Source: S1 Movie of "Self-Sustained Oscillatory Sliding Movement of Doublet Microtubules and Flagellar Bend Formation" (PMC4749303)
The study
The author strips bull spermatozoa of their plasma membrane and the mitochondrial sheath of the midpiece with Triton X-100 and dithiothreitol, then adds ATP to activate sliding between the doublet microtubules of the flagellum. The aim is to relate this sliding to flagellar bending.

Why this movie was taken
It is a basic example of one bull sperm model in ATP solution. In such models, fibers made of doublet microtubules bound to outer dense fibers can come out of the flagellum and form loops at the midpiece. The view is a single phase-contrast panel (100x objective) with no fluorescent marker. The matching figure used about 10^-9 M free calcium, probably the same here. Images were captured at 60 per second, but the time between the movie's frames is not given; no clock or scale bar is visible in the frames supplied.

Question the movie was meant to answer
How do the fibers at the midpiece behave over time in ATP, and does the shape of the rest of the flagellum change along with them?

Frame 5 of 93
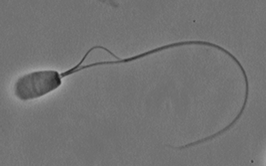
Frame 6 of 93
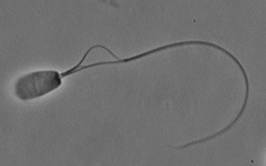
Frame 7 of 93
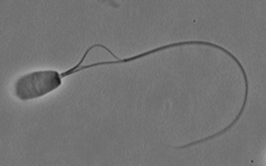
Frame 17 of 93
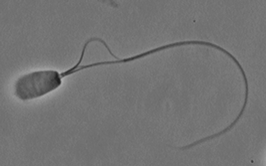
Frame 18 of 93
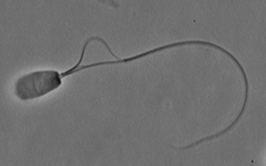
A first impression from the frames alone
A distal straight or reverse-curved zone travels headward as the loop grows and back tipward as it retracts, perhaps following the hidden end of the sliding doublet. Seen: a slight reverse curve near the tip appears as the loop grows. The straightened zone and the sharper bend ahead of it lie closer to the head around frames 32-43, then move tipward and smooth into one arc by about frame 77. Established: a fiber pushed headward as a whole must draw its distal end away from the tip by the slid length. Inference: the moving zone may mark that retreating end, where the number of doublets, stiffness or shear changes. Its excursion looks to be of the same order as the slid length but has not been measured. If so, an ordinary phase-contrast movie would report the otherwise invisible far end of the sliding fiber.

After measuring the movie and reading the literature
Tail-end kink keeps step with sliding fibre
In one stripped bull sperm filmed through one cycle, a small straightened zone near the tail tip moved headward by about the distance that a filament bundle was pushed out near the head, and moved back as the bundle slid in, so it may mark the bundle's hidden far end.

Three tests that the idea needs could not be run: a second cell or cycle, through-focus imaging, and doublet counts at the tail end. Everything below is one cell through one cycle; the other four movies crop or blur the distal tail.

When a stripped bull sperm is given ATP, a fibre bundle slides headward and bulges out as a loop near the head. If the bundle does not stretch, its hidden far end must leave the tip by the slid length. The first reader suspected that a straight or reversed zone near the tip shows this.

The zone is real. With the average tail shape subtracted, a narrow curvature band moves from about 241 to 205 px along the tail while the loop lengthens from 65 to 101 px, then returns. Its slope against loop length is -0.96 out and -1.04 back. A separate model puts the ratio at 0.9 and beats standing shapes, also when trained on extension and tested on retraction. The turn matches the loop's within about a frame, and more proximal windows show no such pattern. Against this, the raw curvature minimum, pulled by the fixed tip hook, gives only 0.45-0.75, so the unit slope depends on removing that shape. The reversal is strongest while the loop grows; later the zone is mostly straight.

The favoured reading, about 60%, is that the zone is tied to the bundle's far end. Its rest position, some 3.5 µm from the tip, is plausible. A second sign is mixed. The distal tail loses 15-20% of its core darkness when the loop is out, as if material had left. But much of it dims at the same moment rather than in order, the boundary has a different slope and lies tipward of the zone, and the dim tail is up to 15% wider, so focus contributes. Passive bending by the hook fits worse but was not modelled, and a wave in step with the loop cannot be excluded from one cycle. The cause, the doublets involved and the mechanics are untested.

The author plots loop sliding for this cell, says fibres retract without flagellar bending, and draws doublets 4-7 ending short of the tip in a hypothetical scheme. He does not mention or measure the distal zone. That measurement is what is new. I found no such live readout in print, but Satir's 1968 paper could not be opened and older bull sperm papers were not found.

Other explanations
1. Elastic accommodation: tail held near the tip and deformed by the changing hook. For: the tip hardly moves; hook shape changes too. Against: hook displacement differs by 3.9 px between extension and retraction at equal loop length, the zone by about 0.7 px (that number comes from the start-dependent fit); standing shapes fit worse, though loop plus hook together reach 49-66%. No elastic model was run. About 15%.
2. A bend or metachronal sliding wave in the distal tail in step with the loop. For: the author describes distal propagating bends. Against: it runs tip-to-base, then reverses with the loop within about a frame. One triangular cycle cannot exclude a shared cause. About 12%.
3. Tilt or defocus. For: the loop defocuses, the distal tail widens up to about 15% while dim, and mid-tail width changes sharply near frames 36-50. Against: focus alone should not give a centreline V in step with the loop. No through-focus series. About 9%.
4. Tracing or background-subtraction artefact. Against: visible by eye and in raw curvature, stable over smoothing 2.5-5 px. For: raw slopes are lower; no simulation. About 4%.

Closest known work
PMC4749303 (opened; nearest known, the source): same cell, loop sliding plotted, and staggered doublet ends drawn in Fig 6A. Left as new: a measured distal curvature zone moving with the loop.
PMC2107504 (Satir 1968, cilium tip and sliding model): tried, not in the open collection. From general knowledge only: fixed cilia show doublet ends shifted at the tip according to bend; electron microscopy, sub-micrometre shifts, not live.
PMC6249098 (opened by keyword): review of dynein switching, cites Satir; no distal-end tracking in those passages.
PMC8217517 (opened by keyword): sliding at the base of mammalian sperm; matched passages concern the neck.
PMC5807425 (opened by keyword): human end piece; supports only the rest position.
PMC10310797 (abstract only): oscillating doublets, no distal-end readout in the abstract.
Ishijima's earlier sliding papers and Lindemann's bull sperm work were not found in the open collection and remain unchecked, so absence in print is provisional.

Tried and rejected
First tracing failed from swapped x/y coordinates and was replaced. Threshold-edge and steepest-slope markers gave unstable slopes, -0.12 to -0.86. The free-shift fit gave 0.91 from one starting point but other minima from others, at equal or better fit, so it is not used as independent evidence; the 0.7 px out/back difference rests on it. Loop traces at frames 38-39 failed and were interpolated; loop length is undefined after frame 84. Wide-aperture darkness does not resolve a travelling step. The earlier draft said tail width barely changed; with wider apertures it rises by up to about 15% in the dim zone, so that argument against defocus is withdrawn.

